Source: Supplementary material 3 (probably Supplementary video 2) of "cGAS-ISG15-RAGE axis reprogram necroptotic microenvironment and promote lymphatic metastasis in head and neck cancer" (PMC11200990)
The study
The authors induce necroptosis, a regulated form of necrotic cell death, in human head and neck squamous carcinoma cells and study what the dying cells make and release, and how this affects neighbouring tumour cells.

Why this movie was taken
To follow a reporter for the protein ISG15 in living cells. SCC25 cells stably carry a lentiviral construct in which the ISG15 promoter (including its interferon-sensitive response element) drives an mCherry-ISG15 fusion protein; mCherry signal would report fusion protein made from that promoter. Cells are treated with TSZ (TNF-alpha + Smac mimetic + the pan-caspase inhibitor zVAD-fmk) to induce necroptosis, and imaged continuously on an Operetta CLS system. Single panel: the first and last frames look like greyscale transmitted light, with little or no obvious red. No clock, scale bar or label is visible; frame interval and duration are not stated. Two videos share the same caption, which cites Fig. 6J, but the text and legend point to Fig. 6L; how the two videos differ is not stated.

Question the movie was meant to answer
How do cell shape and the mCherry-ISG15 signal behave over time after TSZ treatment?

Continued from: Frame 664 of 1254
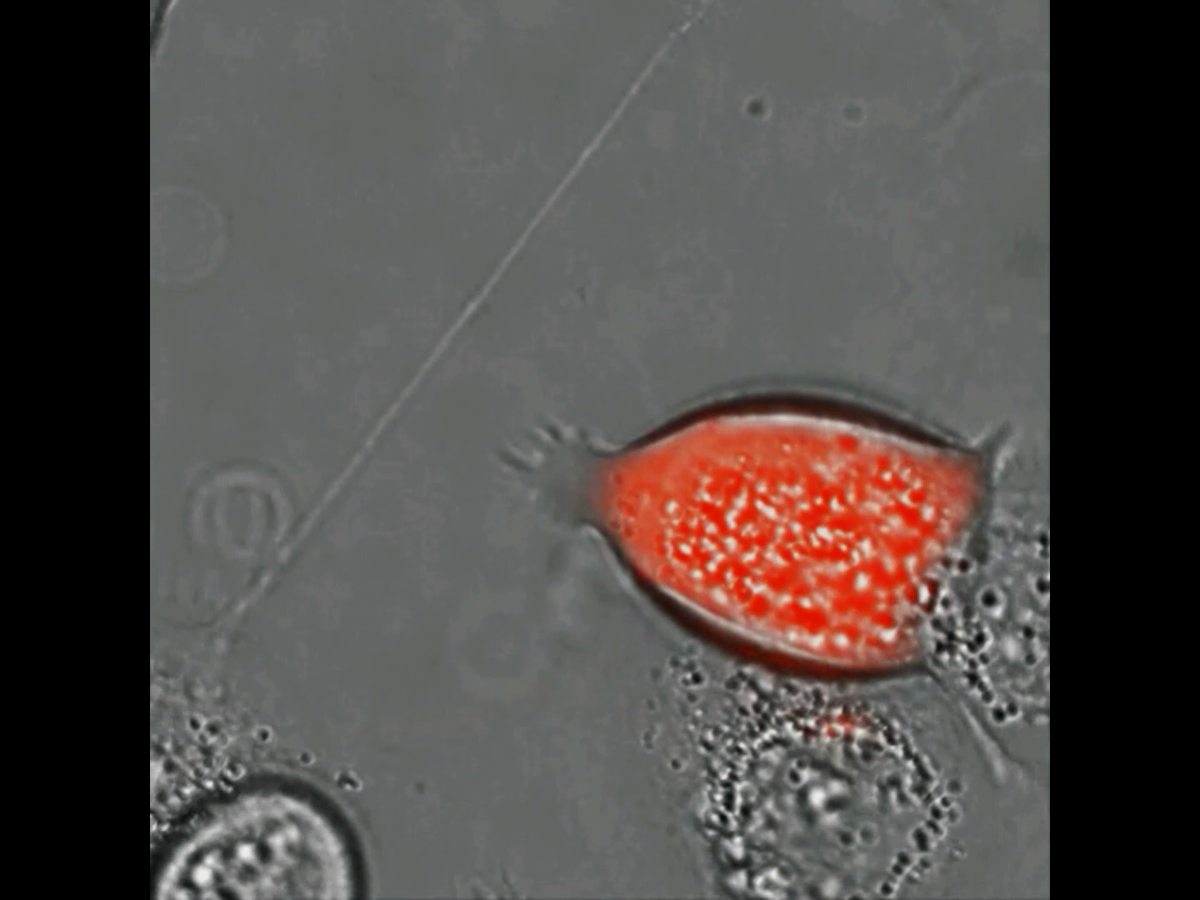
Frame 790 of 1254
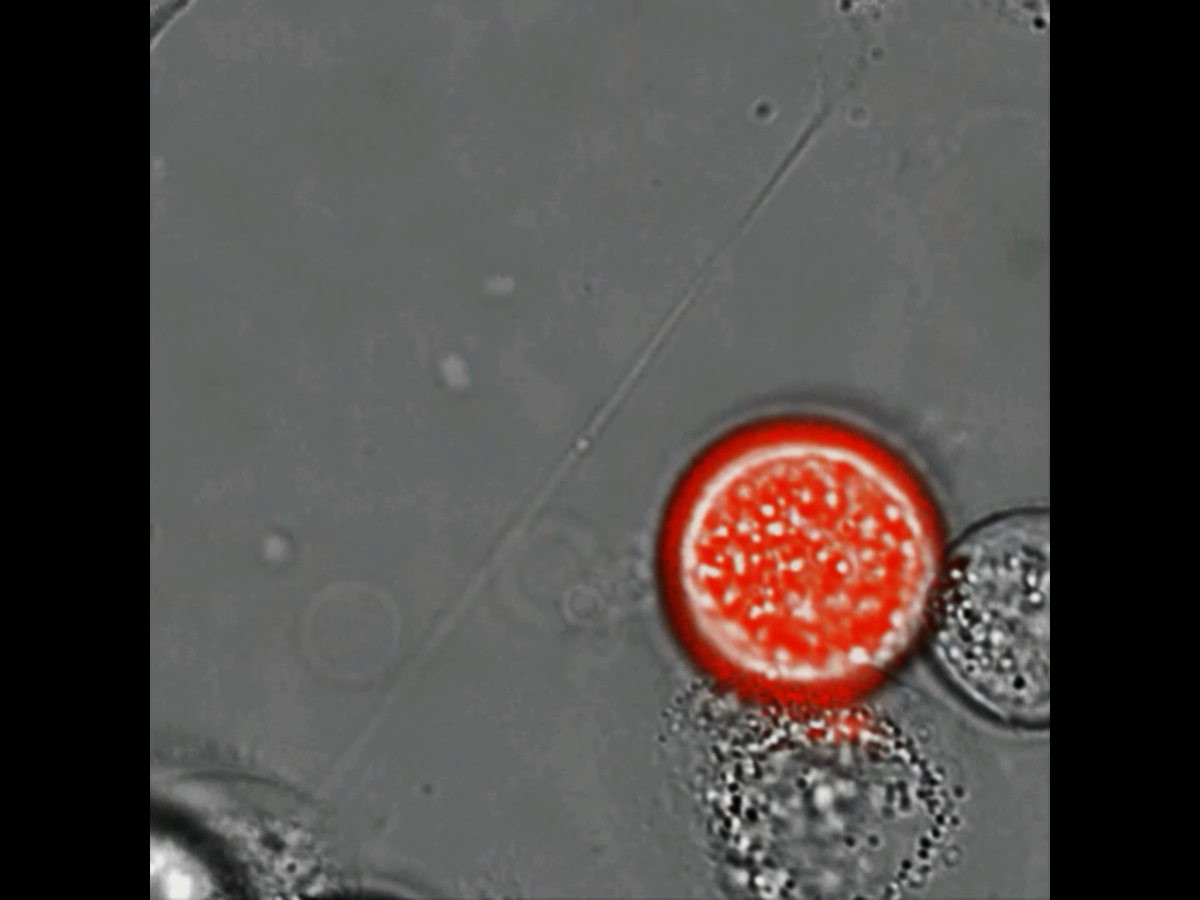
The SCC25 spindle cell loses its front anchorage and rounds up while retaining mCherry-ISG15. The fan I called a working adhesion fails: it thins to a spike, the neck is pulled in to a nub, and the cell becomes a sphere, leaving small vesicles and membrane scraps where it had gripped. Cortical tension has probably overcome the remaining substrate adhesion.

The long rise in fusion protein ends here. Total signal peaks early in the interval, before the cell is round, then slips by about 5% as it becomes a sphere. Signal evens out and reaches the formerly dark rim, probably through thickening and out-of-focus light. Synthesis may now be matched by turnover, although the brightest parts approach the display's limit and could hide a small further gain. The crisp margin and retained protein argue against gross rupture, although modest pre-lytic swelling cannot be excluded.

The granular neighbour behind it also rounds up but stays negative, so rounding alone does not produce signal. The flat neighbour's organelles remain almost motionless, and its juxtanuclear signal now lies partly beneath the bright cell's glow. Near the far end of the thin strand, another cell shows a pale, smooth dome, possibly a bleb or an out-of-focus rounded edge; no rupture is visible.

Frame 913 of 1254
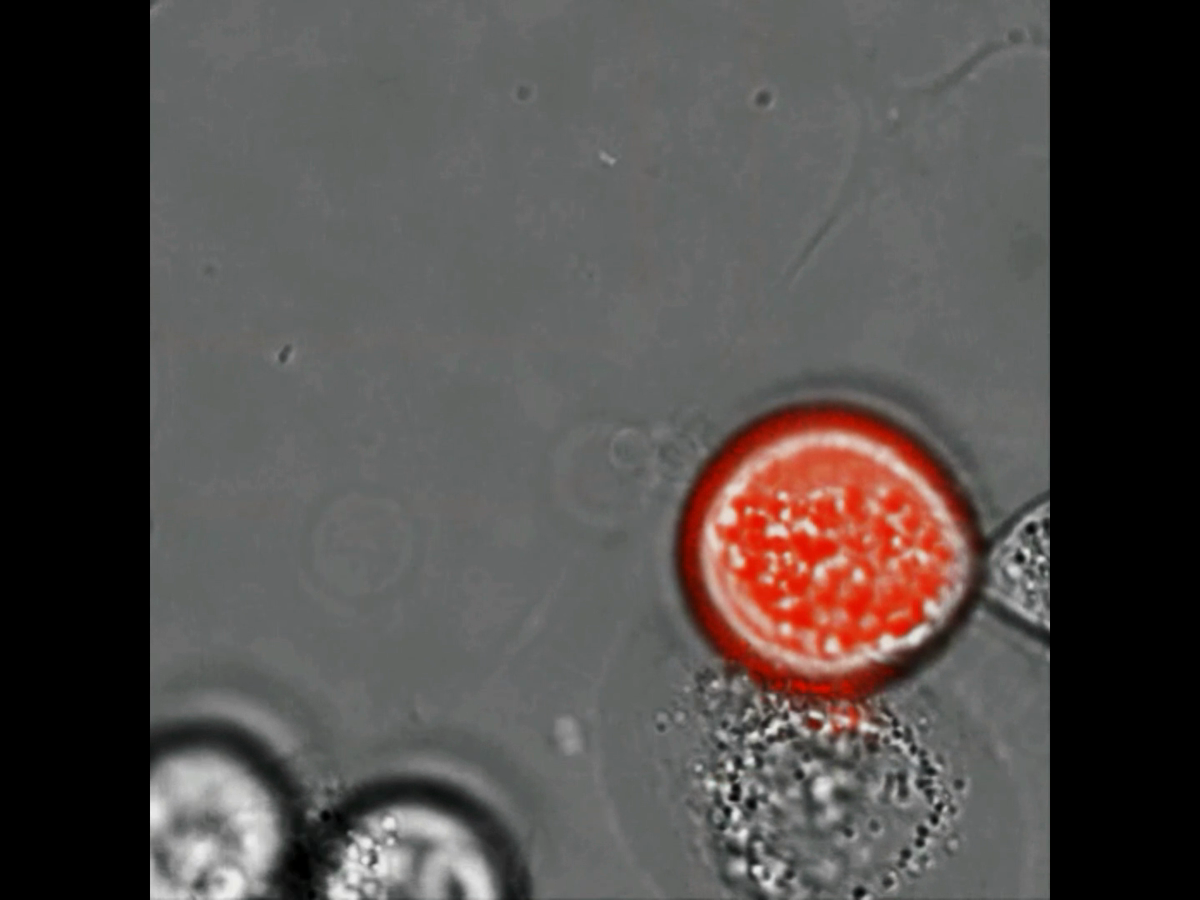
The mCherry-ISG15-positive SCC25 cell stays rounded and intact but is being pulled by its neighbour. The negative rounded cell draws away, both taper toward their shared contact, and the bright cell shifts the same way. A surviving junction or membrane adhesion probably carries the tension.

Inside, vesicles gradually clear one side, leaving a smooth crescent that still holds diffuse signal. Cytoskeletal polarisation, a displaced nucleus or an early vesicle-poor swelling could each explain this. The cell does not enlarge and keeps its dark margin, so lysis is not evident. Its total signal drifts down by about a tenth; turnover or bleaching could each do this while the membrane holds.

The flat neighbour gains a smooth, pale, rounded outline well outside its granules, which barely move while the bright cell's vesicles keep shuffling. A membrane lifted by water around stilled organelles would look like this, so the neighbour has probably swollen and may already be permeable, though no dye tests that. Two cells near the strand's former far end come into view rounded, refractile and negative. The pale dome noted earlier was therefore probably a rounded cell's edge, not ballooning. The strand's middle section fades from view, so it may have detached or broken.

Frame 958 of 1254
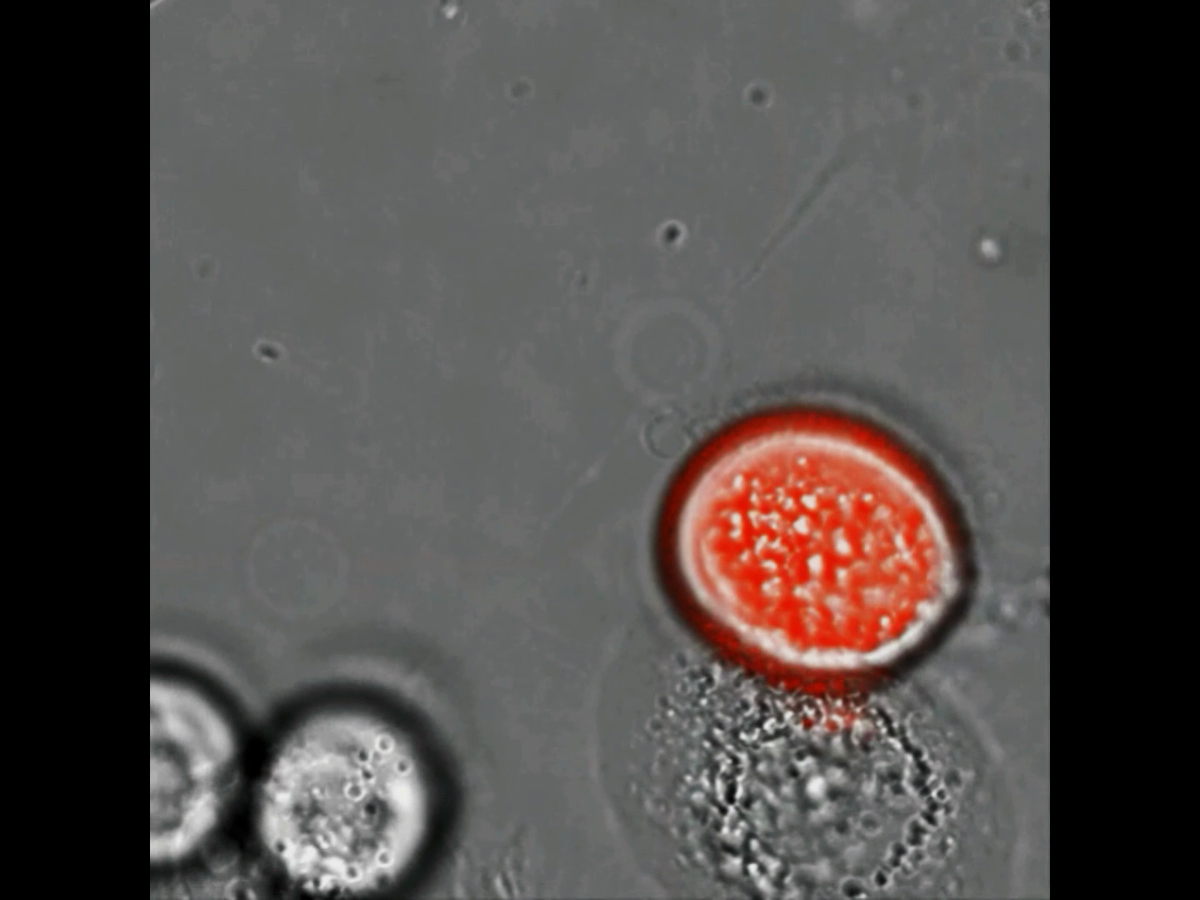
The mCherry-ISG15-positive SCC25 cell is losing its connection to the neighbour that had been pulling on it, and it survives the separation intact. The neighbour's tapered end withdraws slowly, then thins quickly to a thread and leaves only scraps, as expected if a last adhesion or membrane tether gives way. The positive cell keeps a small point at the old contact, becomes more oval and shifts slightly away, perhaps recoiling as tension falls.

Its vesicles spread back into the smooth crescent, which shrinks. That reversal makes progressive vesicle-poor swelling less likely and favours organelle movement or rotation of the rounded cell. Fusion-protein signal stays high, with a slight further decline, and its retention still argues against gross rupture.

The flat neighbour's smooth outline sharpens, and fine particles appear in the zone between it and the motionless granules, as if contents were loosening inside a swollen membrane. The paired rounded cells drift together, refractile and negative; granules become visible in one, perhaps as it rolls. The strand reappears long and branched before fading again, so my tether-breakage reading is doubtful; it may be moving through focus.

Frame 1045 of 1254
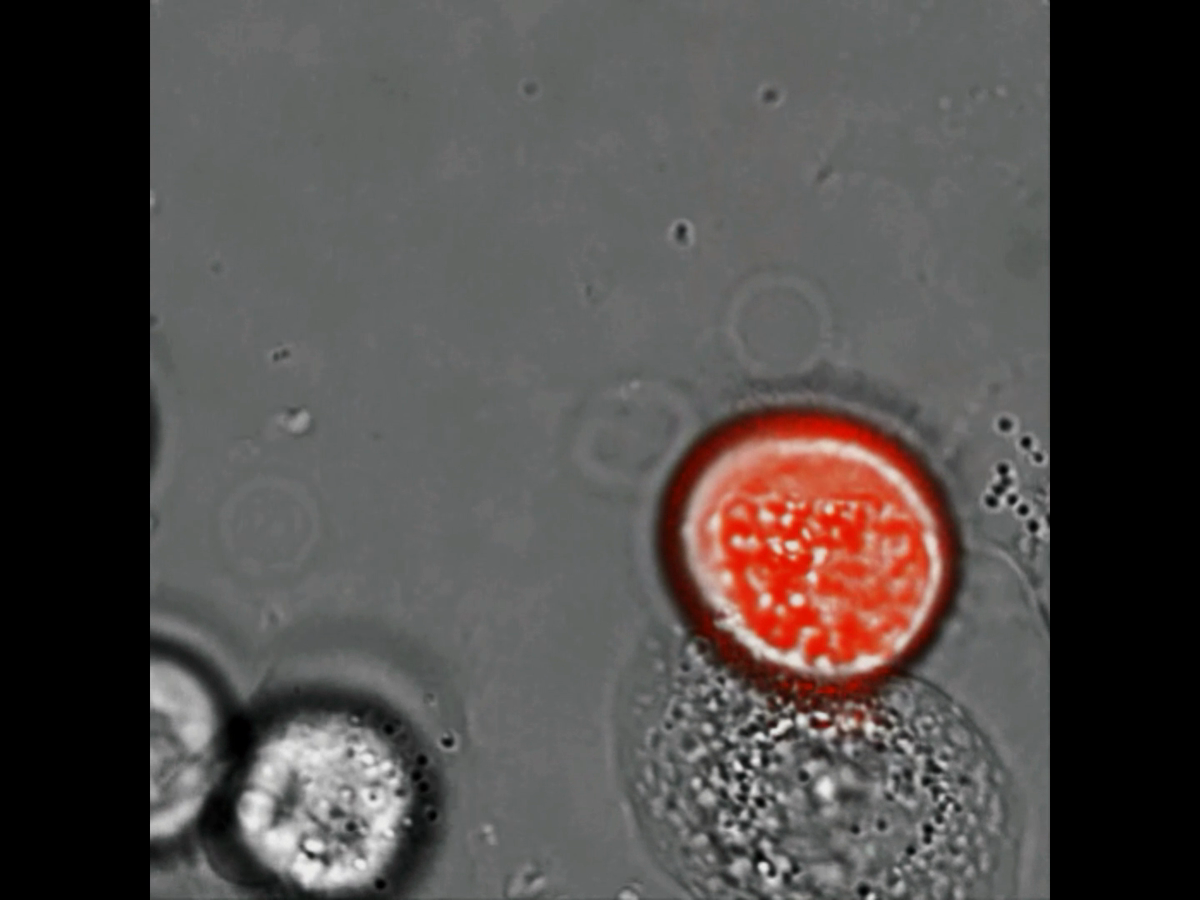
The negative rounded SCC25 cell of the pair appears to be re-spreading. Dark granules that lay over its body move in steps to its refractile margin and then beyond it, and a faint edge lies farther out. This suggests they occupy a thin lamella advancing beneath the thick body, although shed vesicles or released debris could look similar. If it is a lamella, rounding in these cells is reversible and not yet terminal. Another granule-bearing edge enters beside the positive cell, probably a spreading neighbour.

The mCherry-ISG15-positive cell absorbs its small point and becomes rounder without enlarging. The vesicle-poor crescent reopens as vesicles settle toward the opposite side; its return at constant size again fits internal movement or rotation better than swelling. Signal holds steady, and the margin remains crisp, so there is no sign of rupture.

The flat neighbour now looks like a swollen, inert body: its outline is thin and smooth, rounded particles fill the space up to it, and its granules hold one pattern while those of the pair and the bright cell keep moving. It has probably died, perhaps by necroptosis, without a diffuse mCherry-ISG15 rise. Part of its remaining juxtanuclear signal may be glow from the bright cell.

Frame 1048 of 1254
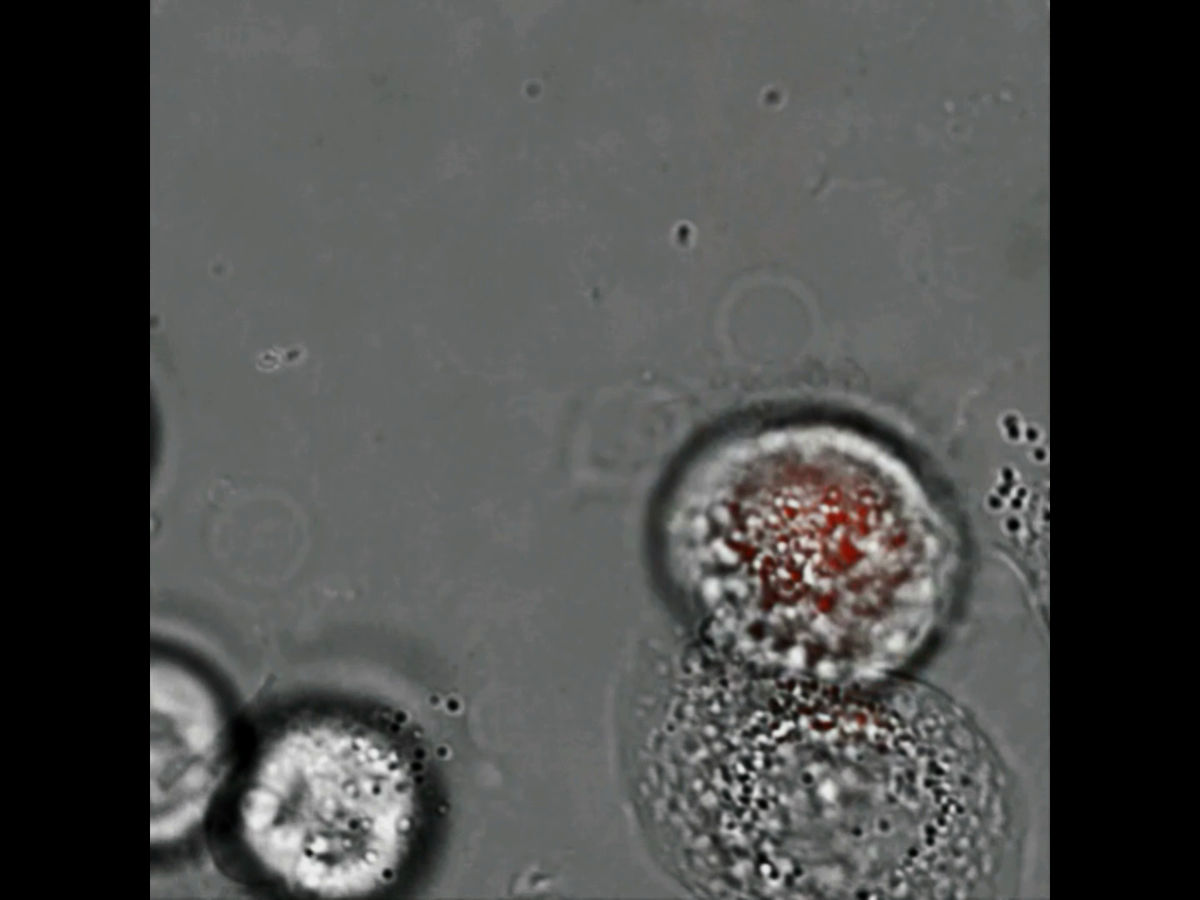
The mCherry-ISG15-positive SCC25 cell abruptly loses membrane integrity and most of its soluble fusion protein escapes, the clearest lysis so far. The signal had stayed high for a long stretch, yet within three frames it collapses to about a tenth, leaving patchy remnants among the central vesicles. The cell widens slightly and its dark refractile margin turns grey and thin, as expected when cytosolic protein leaks out, water enters and the contents approach the medium's refractive index. Vesicles remain inside and coarsen toward the periphery, so the membrane has been breached without the cell body dispersing.

The transmitted-light change at the same moment shows that this is lysis, not only a lapse in fluorescence detection. The flat neighbour's juxtanuclear signal drops too, by about a third, partly because the bright cell's glow is gone, so it is a poor reference. TSZ treatment makes MLKL-driven permeabilisation the probable cause, though MLKL is not imaged; in other work TSZ raises phospho-MLKL in SCC25 cells (PMC7244585). The residual signal may be trapped in organelles, bound to structures or still leaving. Released protein would dilute too quickly to brighten the medium, but could reach neighbouring cells. The rounded pair remains intact.

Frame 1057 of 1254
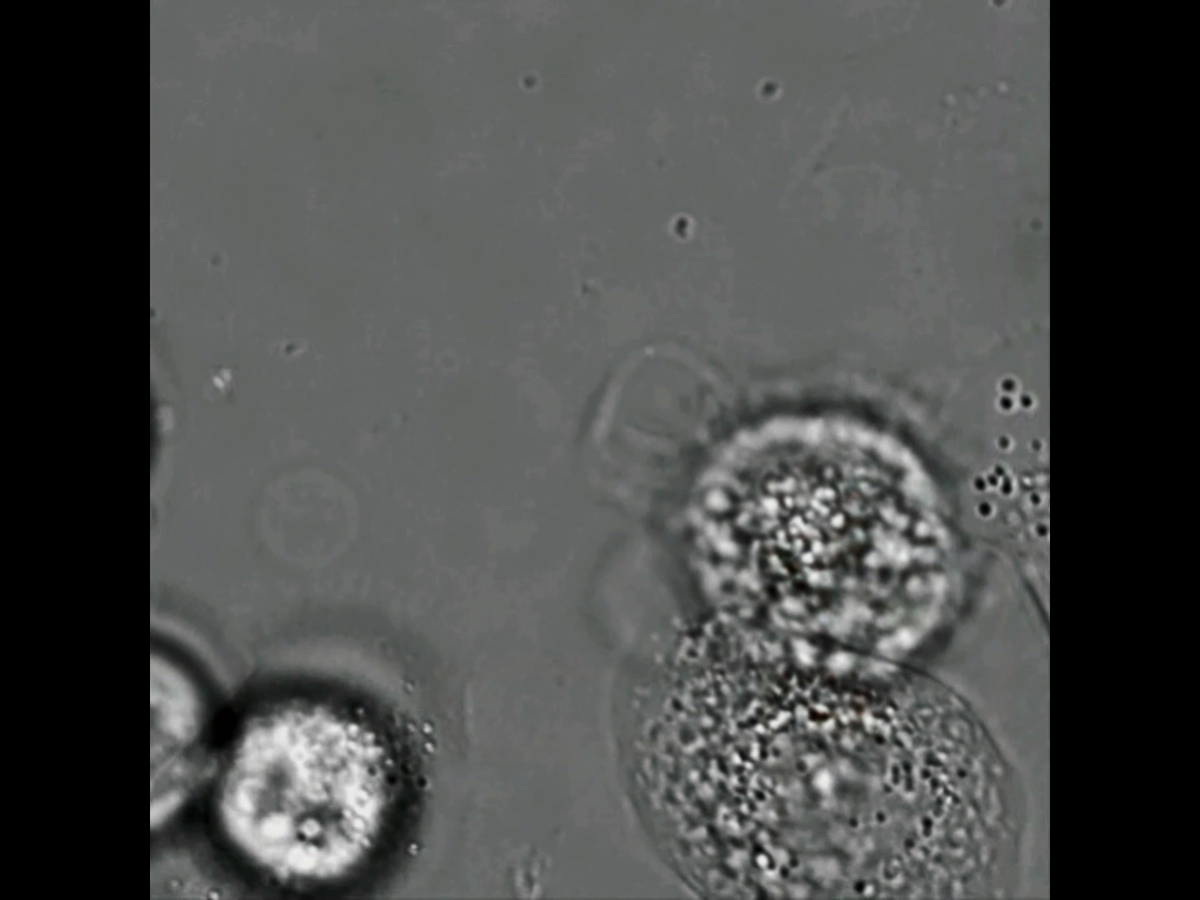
The SCC25 cell breached in the last interval now loses almost all its remaining mCherry-ISG15, so most of that residue was probably soluble protein still escaping, not protein bound or trapped in organelles. The patchy signal drops to a trace within about three frames and does not recover. The flat neighbour's juxtanuclear signal falls in step, to a small fraction of its former level. Much of it was probably light from the bright cell, so it cannot confirm that detection stayed constant; the changes in the lysed cell's structure are the stronger evidence.

The lysed cell's dark refractile rim fades while its coarse vesicles stay packed in a similar body: a permeable shell, not a dispersed one. A clear, organelle-free dome appears at its side next to the flat neighbour, probably a bleb filled by water and dilute cytosol. A second thin-walled bubble higher up enlarges, perhaps as a nearby drifting ring merges with or overlaps it. Both fit necroptotic ballooning.

The negative rounded pair remains refractile and intact. The granules beyond one cell's margin draw closer to it and turn brighter, partly from focus, so its re-spreading has at least paused. The flat neighbour keeps its smooth outline and unmoving granules.

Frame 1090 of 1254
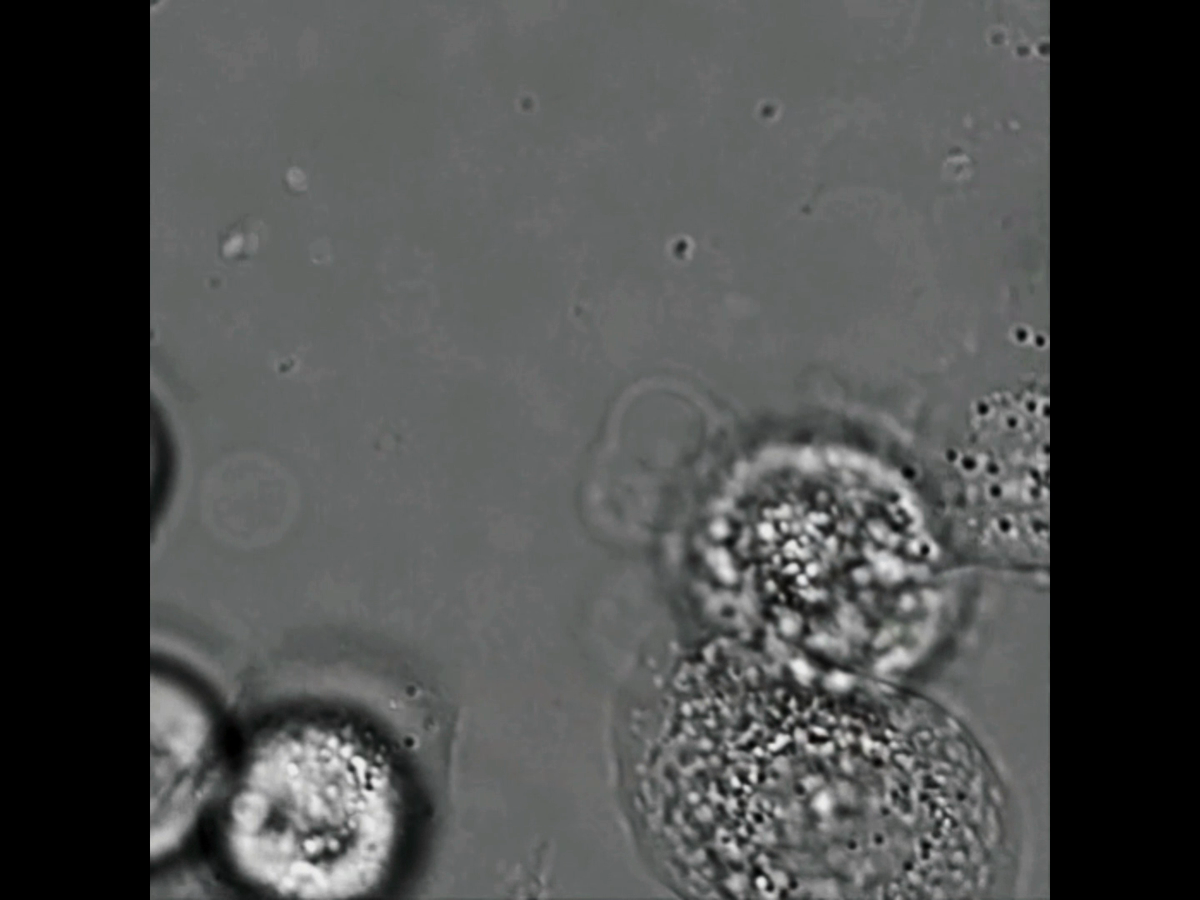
The lysed SCC25 cell persists as a leaky shell, with no mCherry-ISG15 recovery, while living neighbours keep reshaping around it. Its coarse vesicles stay packed inside, probably held by a collapsed cytoskeleton and remaining membrane. The clear dome beside the flat neighbour fades from view, whereas the upper bubble stays attached as two rounded lobes, with no sign of further ballooning.

On the opposite side, a granule-bearing cell extends toward the shell. Its dark granules approach and overlap the shell's margin, and its taut edge or process swings while still meeting it. The neighbour is probably spreading or pulling on a surviving adhesion; uptake is not shown.

The negative rounded cell stays refractile, and its granules shuffle within a persistent faint outer edge. This supports a thin attached lamella.

The last trace of the flat neighbour's juxtanuclear signal disappears. With its organelles as still as those in the shell and its outline smooth and swollen, this cell looks dead as well, probably since before the bright cell burst. Slow loss of remaining fluorescent material would fit that, as would bleaching; it never showed the bright cell's diffuse signal.

